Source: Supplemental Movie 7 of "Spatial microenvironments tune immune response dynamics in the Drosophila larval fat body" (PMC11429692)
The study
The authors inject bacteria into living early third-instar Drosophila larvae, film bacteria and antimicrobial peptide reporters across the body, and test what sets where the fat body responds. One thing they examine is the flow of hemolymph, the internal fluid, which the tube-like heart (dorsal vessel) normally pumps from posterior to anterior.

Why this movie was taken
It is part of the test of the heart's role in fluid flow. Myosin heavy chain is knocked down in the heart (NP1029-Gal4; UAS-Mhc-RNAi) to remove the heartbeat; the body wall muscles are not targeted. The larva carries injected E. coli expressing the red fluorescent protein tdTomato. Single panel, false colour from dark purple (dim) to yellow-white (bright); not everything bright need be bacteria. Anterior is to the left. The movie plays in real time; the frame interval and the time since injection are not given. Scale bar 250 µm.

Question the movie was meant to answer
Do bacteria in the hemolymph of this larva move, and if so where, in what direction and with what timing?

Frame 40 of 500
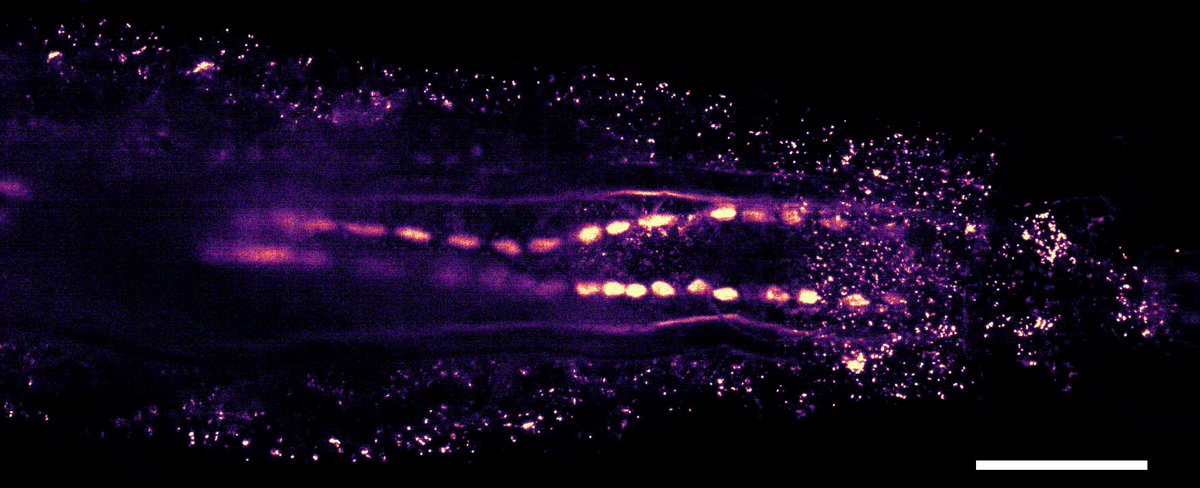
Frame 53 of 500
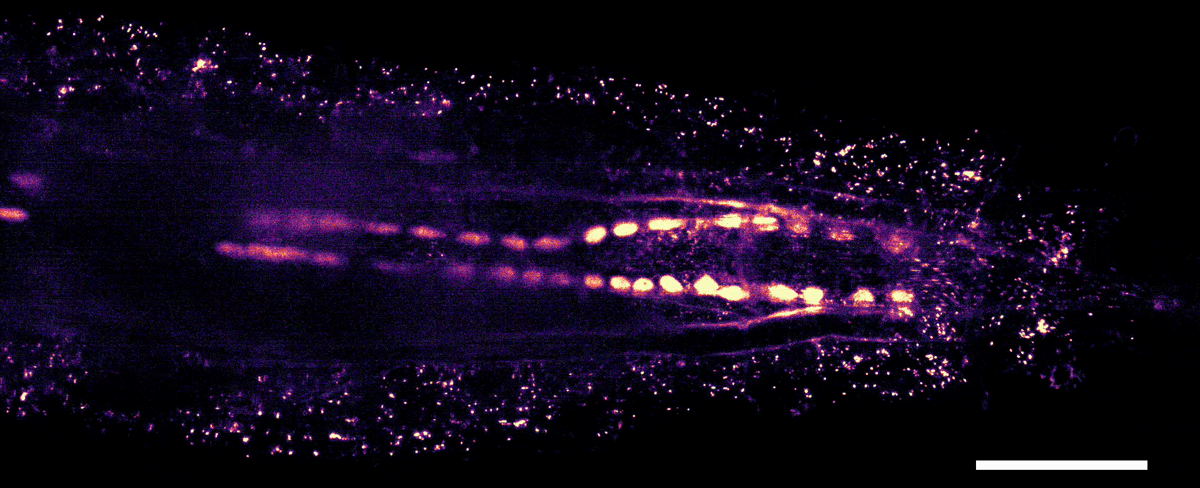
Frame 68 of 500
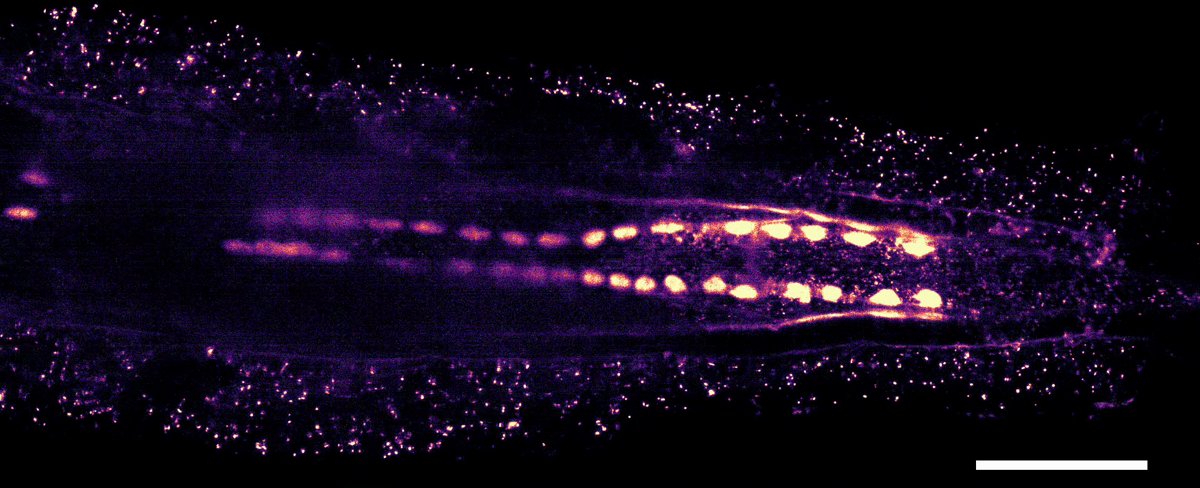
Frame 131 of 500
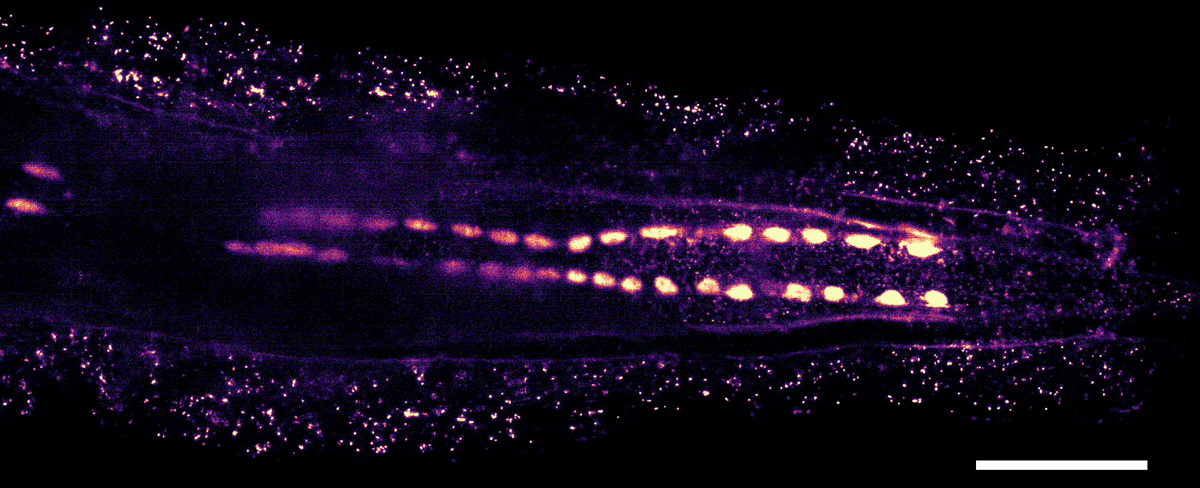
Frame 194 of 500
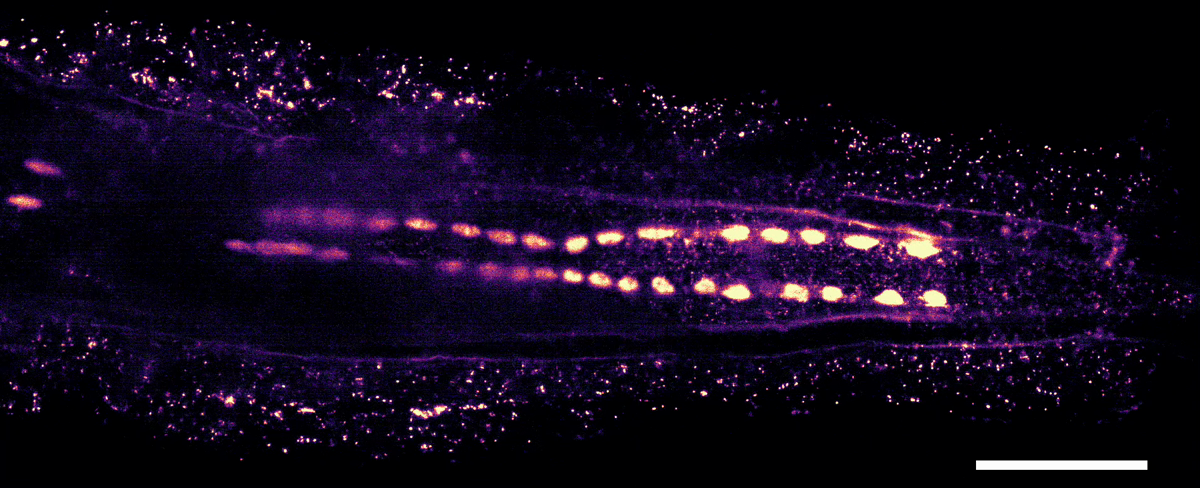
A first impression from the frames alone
One flank carries a long forward stream while the body is nearly still and the other flank drifts backward. Seen: after the recoil, bacteria on one flank turn at about frame 95 and run forward more than 100 µm, while the outer rim is still, tissue moves far less and the other side drifts backward slowly. Established physics: at this size and speed viscosity stops flow almost at once, so the fluid cannot coast on inertia. My earlier wording 'coast to a halt' was therefore misleading, and some pressure difference must last as long as the stream. Inference: slow muscle tone, gut movement, elastic refilling or bending of the unseen anterior body could supply it. Opposite directions on the two sides raise the possibility of circulation around the body without a heart.

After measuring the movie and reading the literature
Bacteria stream forward along one body side
In one episode in one fly larva whose heart does not beat, bacteria on one side of the body streamed forward by about a quarter of a millimetre while those on the other side drifted slowly backward, as the front of the body shifted slightly sideways.

The stream is real, but it is one event: it occurs in 1 of 2 long pauses of 1 larva. After the body recoils, bacteria in the inner lower flank reverse at about frame 95-98 and run forward in pulses until about 178. Flow through fixed windows adds up to 237-282 µm in front, 128 µm farther back, 23 µm behind that and about zero at the rear. Spot tracking agrees: 80% of 114 lower-inner tracks move forward and none backward, while 115 rim tracks have a median speed of zero. Only 7 of the 114 were followed beyond 100 µm. The opposite drift is weaker: 12-50 µm backward, with 21% of 147 tracks clearly backward, and some of it may be tissue carry.

The cause was not tested and cannot be with this file: muscle was not blocked, and head, gut and other depths are not shown. The first reader was right that inertia cannot carry the flow. The body is also not quite still. Two anterior pericardial cells shift 10-14 µm toward the upper flank and stop when the stream stops; during the stream, shift and flow have the same sign in 8 of 8 ten-frame blocks, and their rates correlate beyond a circular-shift null. I therefore favour a slow one-sided movement of the anterior body wall.

Several measurements oppose a simple bend. Outside the stream the sign agrees in only 8 of 21 blocks. A 3 µm shift gave almost no flow in frames 1-28 and accompanied strong backward flow in the recoil. In the second pause about 60 µm of backward flow occurred without a consistent shift. The upper front edge moved inward, suggesting that this flank narrowed (all). Lower anterior tissue did not measurably lengthen. Bending may act here, but it is not a rule for this larva.

Circulation around the body is not supported: both flows die out toward the rear, and outside the stream the relation between flanks reverses. A crossing at another depth remains open. Gut movement or elastic refilling could contribute. In the only other movie with moving bacteria, from a larva with a beating heart, all six regions drift backward.

The paper already attributes residual flow to body wall contractions, and its figures for this experiment contain no flow data. Contraction-driven flow outside the heart is known in mosquitoes. What is left is a single measured case of opposite flank flow. Imposed left and right bends with tracer beads in several heartless larvae would decide whether the streaming side follows the bend.

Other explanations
1. Gut movement, elastic refilling or axial re-extension. For: the lower inner border line follows the small later oscillations (r 0.95), and axial recoil clearly drives the earlier backward flow. Against for the stream: border line correlates 0.14 in frames 98-178, and the stream exceeds the recoil. Gut not imaged. 0.27.

2. Circulation around the body, or a loop across it. For: opposite flows with coupled rates (r -0.8; upper-backward and stream blocks rank 0.95, n = 8). Against: no posterior through-flow; outside the stream the block relation reverses (-0.65, n = 21); no sustained turning. A local crossing at another depth is open and would be needed if fluid enters the lower flank between x 300 and 550. 0.1 as circulation.

3. Coasting on inertia: rejected; viscous damping in such a channel takes tens of milliseconds (established physics), the stream lasts about 80 frames and is pulsed.

4. Local tissue carry or stage drift: rejected for the lower stream; nearby tissue moves 3-8 µm. Not rejected for part of the weak upper drift, where tissue moves 13 µm backward out of 12-50.

5. Bacterial swimming: very unlikely; neighbours pulse together.

6. Compensating flow in the same flank: none strong beside the stream, but outer rows at x 0-100 read 26-59 µm backward. Other depths unseen; not excluded.

Remaining 0.08: anything else.

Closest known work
Nearest opened: PMC2944847 (passages). Adult mosquitoes; ventral abdominal contractions speed extracardiac hemolymph flow tracked with microspheres. Same: body wall movement drives flow outside the heart. Differs: beating heart, adult, overt contractions, dorsal/retrograde flow. Left as new: forward flow on one flank with weak backward drift on the other, in a heartless larva, outlasting the visible recoil; one episode.

PMC11429692 (source, opened): same larva and general statement, no direction, asymmetry or timing.

PMC6465363 (opened, passages): beetle; abdomen-thorax pressure differences during some abdominal movements, gut translation as possible regulator. Same: movement-generated pressure gradients in an open hemocoel. Differs: fore-aft, pressure not particles.

PMC10147947, PMC9199175, PMC5027632: seen only in search results, not opened. Ten searches were not exhausted; the eight run covered titles and abstracts only and found no opposite-flank flow in an insect larva.

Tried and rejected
- Duplicate or spliced frames: none at lags tested; bumps about every 30 frames look like keyframes (inference).
- Simple lateral bending as a general rule: fails outside the stream; my first probability of 0.75 was too high.
- 'No bend, no stream' from the pause 366-458: weakened, since that pause has 60 µm backward flow without a consistent shift.
- Narrowing of the lower flank as fluid source: inner line stable to 2-4 px at most positions (6 px once at x 625), outer edge changes up to about 19 px by bin, mostly in front; insufficient in plane, depth unseen.
- Frame rate: not given; if 0.03 s/frame as in the beating-heart movie, about 2.4 s at near 100 µm/s (inference).
- First tracking script failed on a library argument, replaced in a check.
- Row-table values above 1000 µm are correlation noise in dark windows.

